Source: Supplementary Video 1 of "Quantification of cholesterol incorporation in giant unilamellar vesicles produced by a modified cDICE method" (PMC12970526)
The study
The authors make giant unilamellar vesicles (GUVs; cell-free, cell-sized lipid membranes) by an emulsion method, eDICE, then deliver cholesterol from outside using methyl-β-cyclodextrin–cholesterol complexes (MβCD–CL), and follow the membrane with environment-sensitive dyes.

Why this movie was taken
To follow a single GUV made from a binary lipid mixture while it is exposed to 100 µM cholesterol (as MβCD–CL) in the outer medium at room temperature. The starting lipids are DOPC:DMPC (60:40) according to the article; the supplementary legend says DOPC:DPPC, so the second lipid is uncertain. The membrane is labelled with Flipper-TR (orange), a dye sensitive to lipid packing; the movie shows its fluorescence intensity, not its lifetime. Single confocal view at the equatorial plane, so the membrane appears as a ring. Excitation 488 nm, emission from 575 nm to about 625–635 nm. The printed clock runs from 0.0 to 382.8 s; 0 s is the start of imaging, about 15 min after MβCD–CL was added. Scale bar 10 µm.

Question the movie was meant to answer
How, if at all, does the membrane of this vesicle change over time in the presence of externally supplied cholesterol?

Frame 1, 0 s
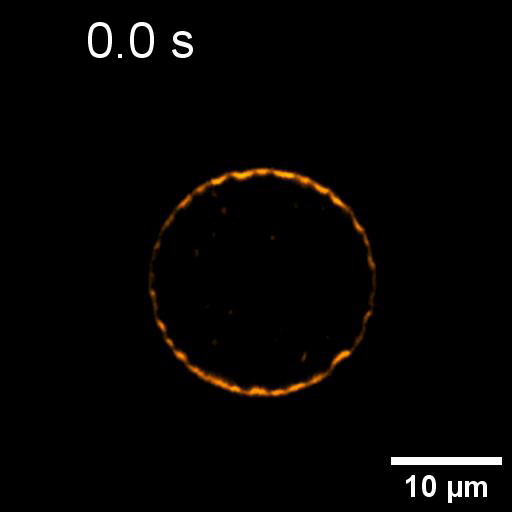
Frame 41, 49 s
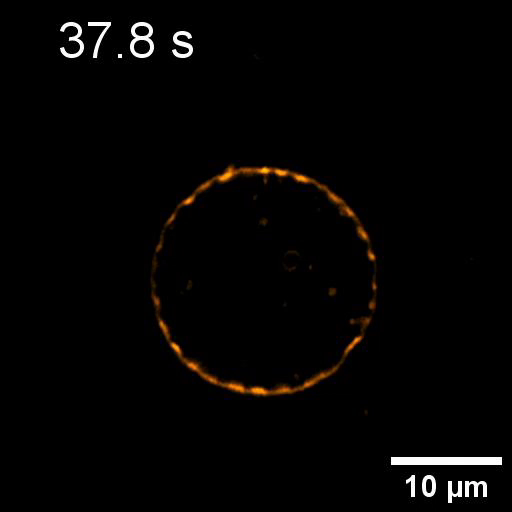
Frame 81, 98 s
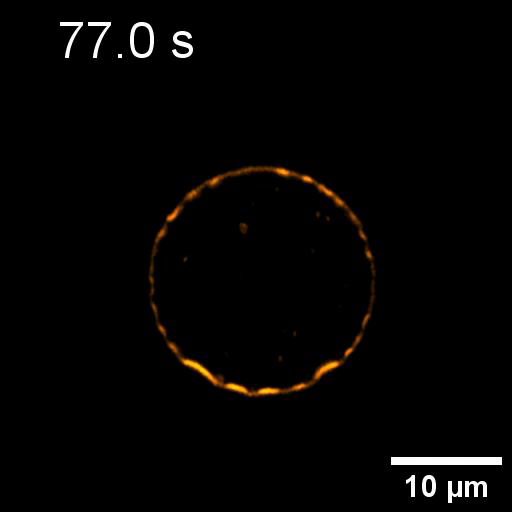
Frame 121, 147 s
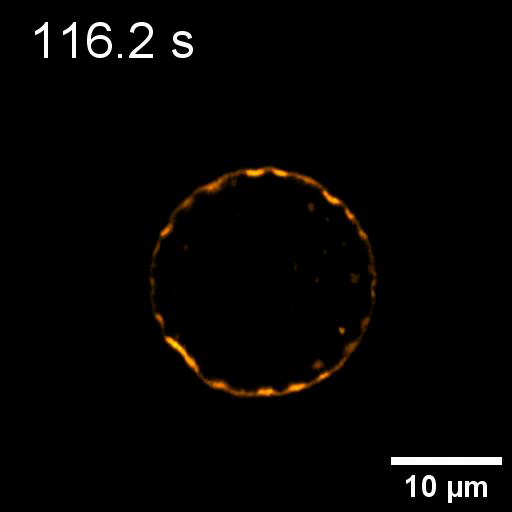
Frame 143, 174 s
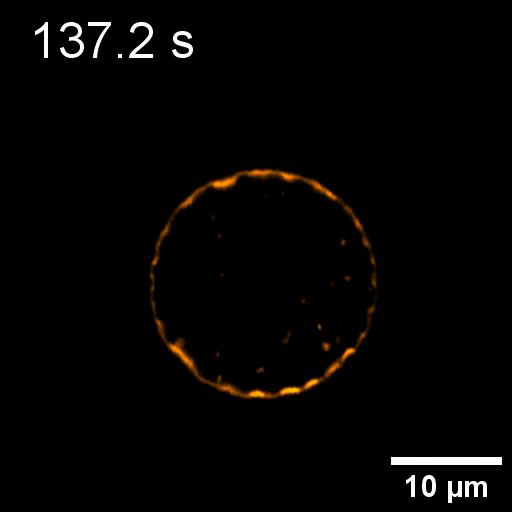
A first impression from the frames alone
Angular brightness pattern reverses across the gap: dye reorientation in the membrane, or altered imaging geometry. Seen: early, the top and bottom membrane is brighter than the flanks; from 240.0 s the poles are the dimmest membrane, even within one phase. The vesicle also sits at a different place in the field. Established: polarised light excites a membrane dye according to its transition-dipole angle, so a ring shows bright and dim poles. Inference: with fixed polarisation, a reversal would mean that the average dipole swung from nearer the membrane plane to nearer the normal, as could happen if the chains became more ordered. A rotated scan or image, or a changed optical path, is the simpler explanation. If molecular, it would report the membrane change without a lifetime measurement.

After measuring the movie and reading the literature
Bright axis of vesicle flips between two recordings
In one vesicle, the brightest membrane switches from top and bottom to left and right across the unrecorded gap in the movie; this most likely reflects a changed orientation of image relative to laser polarisation rather than cholesterol turning the dye over, but the settings that would prove it are not reported.

The cause of this reversal cannot be proved from the movie. Acquisition settings, a second polarisation or an unbroken recording would be needed, and none is available; my own scan-direction test was inconclusive. What follows concerns one vesicle and one gap.

A membrane dye excited by linearly polarised light makes a vesicle's outline bright in some directions and dim a quarter-turn away. The first reader saw this pattern turn over across the gap.

That is seen. Before the gap, the poles are more than three times brighter than the flanks in 144 of 144 frames, with a bright axis at 83 ± 5°. After it, the ratio is below 0.45 in 40 of 40 frames measured, and the dim phase alone keeps an axis of 169-174° in all four late segments. The bright caps agree at 176°. For the whole ring the poles stop being dimmest at about frame 225, when caps settle there.

I infer that the two clips were recorded, or exported, with different orientation relative to the laser polarisation (about 88%). All of the change lies in the gap. The field jumps 4.4 µm at a title card. Both phases are affected. Small rings in the lumen follow: 5 of 6 early measurements are bright at the poles and 7 of 7 late ones at the flanks. These are repeat views of perhaps one ring per clip; the odd early reading is probably a failed fit; and the late ring is brighter and touches the wall, so they need not be the same object.

Several results do not help. Early contrast dips from 8.3 to 4.3 and recovers to 6.0, the early axis wanders by about 10°, late contrast weakens, and the inversion is only roughly reciprocal. The paper's stills contain both axes, but top-and-bottom in DOPC (Fig. 2b) and left-and-right in binary mixtures (Fig. 5). The only same-lipid contrast is with this movie (Fig. 6a), so the stills do not exclude a lipid effect. The authors call the NR12A pattern consistent in all vesicles.

The molecular alternative, a dye swinging from nearly in-plane to nearly upright, predicts the same quarter-turn and keeps about 6%. It would have to finish within the gap in both phases, and would far exceed the known Laurdan tilt difference of 41° to 32° between phases.

The source paper already describes photoselection for its other dye and displays this reversal without remark. What remains new is a measured caution: brightness around the ring should not be compared across this splice.

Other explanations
A. Dye reorientation from near the membrane plane to near the normal as chains order (about 0.06). For: same perpendicular axis; fixed polarisation cannot be excluded without metadata; the stills' axis co-varies with lipid. Against: it must complete within about 100 s in both phases and in the lumenal rings; the ratio is no nearer 1 at the edges of the gap than elsewhere. On a simple one-photon model (inference, ignoring lens and display effects) mean cos²(angle to normal) would go from about 0.08-0.1 to about 0.7 in the dim phase; Laurdan's measured phase difference is only 41° vs 32°.

B. Domain redistribution alone (about 0.02). For: domains move and merge. Against: the dim phase alone is reversed in 4 of 4 late segments, and 7 of 7 late lumenal measurements agree.

C. A different vesicle after the gap. Not excluded: only the equal radius supports identity. It does not by itself flip the axis under unchanged optics and a similar dye orientation. It would weaken any before/after reading.

D. Bleaching, focus, saturation or other (about 0.04). None is expected to reverse a cos2θ pattern; ring signal is similar across the gap (1077 vs 1140).

E. Physical rotation of the vesicle: about 0, because a photoselection axis is fixed to the laser.

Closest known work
NEAREST: PMC12970526 (source, opened): photoselection for NR12A. Same: cause of the arcs. Differs: the reversal in Video S1 is displayed but not remarked on. What is left as new is only the measurement of that reversal, a caution about this splice.
PMC7881160 (opened): quantitative linear dichroism with horizontal and vertical polarisation on membranes, including dye-stained vesicles. Same: arc brightness depends on polarisation relative to the membrane. Differs: polarisation set deliberately, other dyes.
PMC12207572 (opened): Laurdan lies nearer the normal in ordered (about 32°) than in disordered phase (about 41°). Same: order-dependent dye tilt. Differs: small shift, supported bilayer, other dye.
PMC6333237 (opened): flipper probes planarise with order; the passages found give no dichroism test.
PMC5607142, PMC3386959: search results only, not opened.
Benninger et al. 2005: seen only as a reference in a check.

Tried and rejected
First segmentation by hole filling failed; its angular fits are void and were replaced by circle fit and path tracking. Contour roughness and spatial-frequency anisotropy as tests of scan direction: confounded by brightness and domain bulges. Left-right and top-bottom line-jitter correlation: signs inconsistent (|r| up to 0.12); gives no support to image rotation and none against it. Automatic detector for lumenal rings found nothing, even rings visible by eye, so its null is discarded; rings were located by hand, which allows selection. Whole-ring envelope fits after about frame 210 drift from 160° to 122° with R2 0.14-0.39 because caps move; only dim-phase fits are used there.

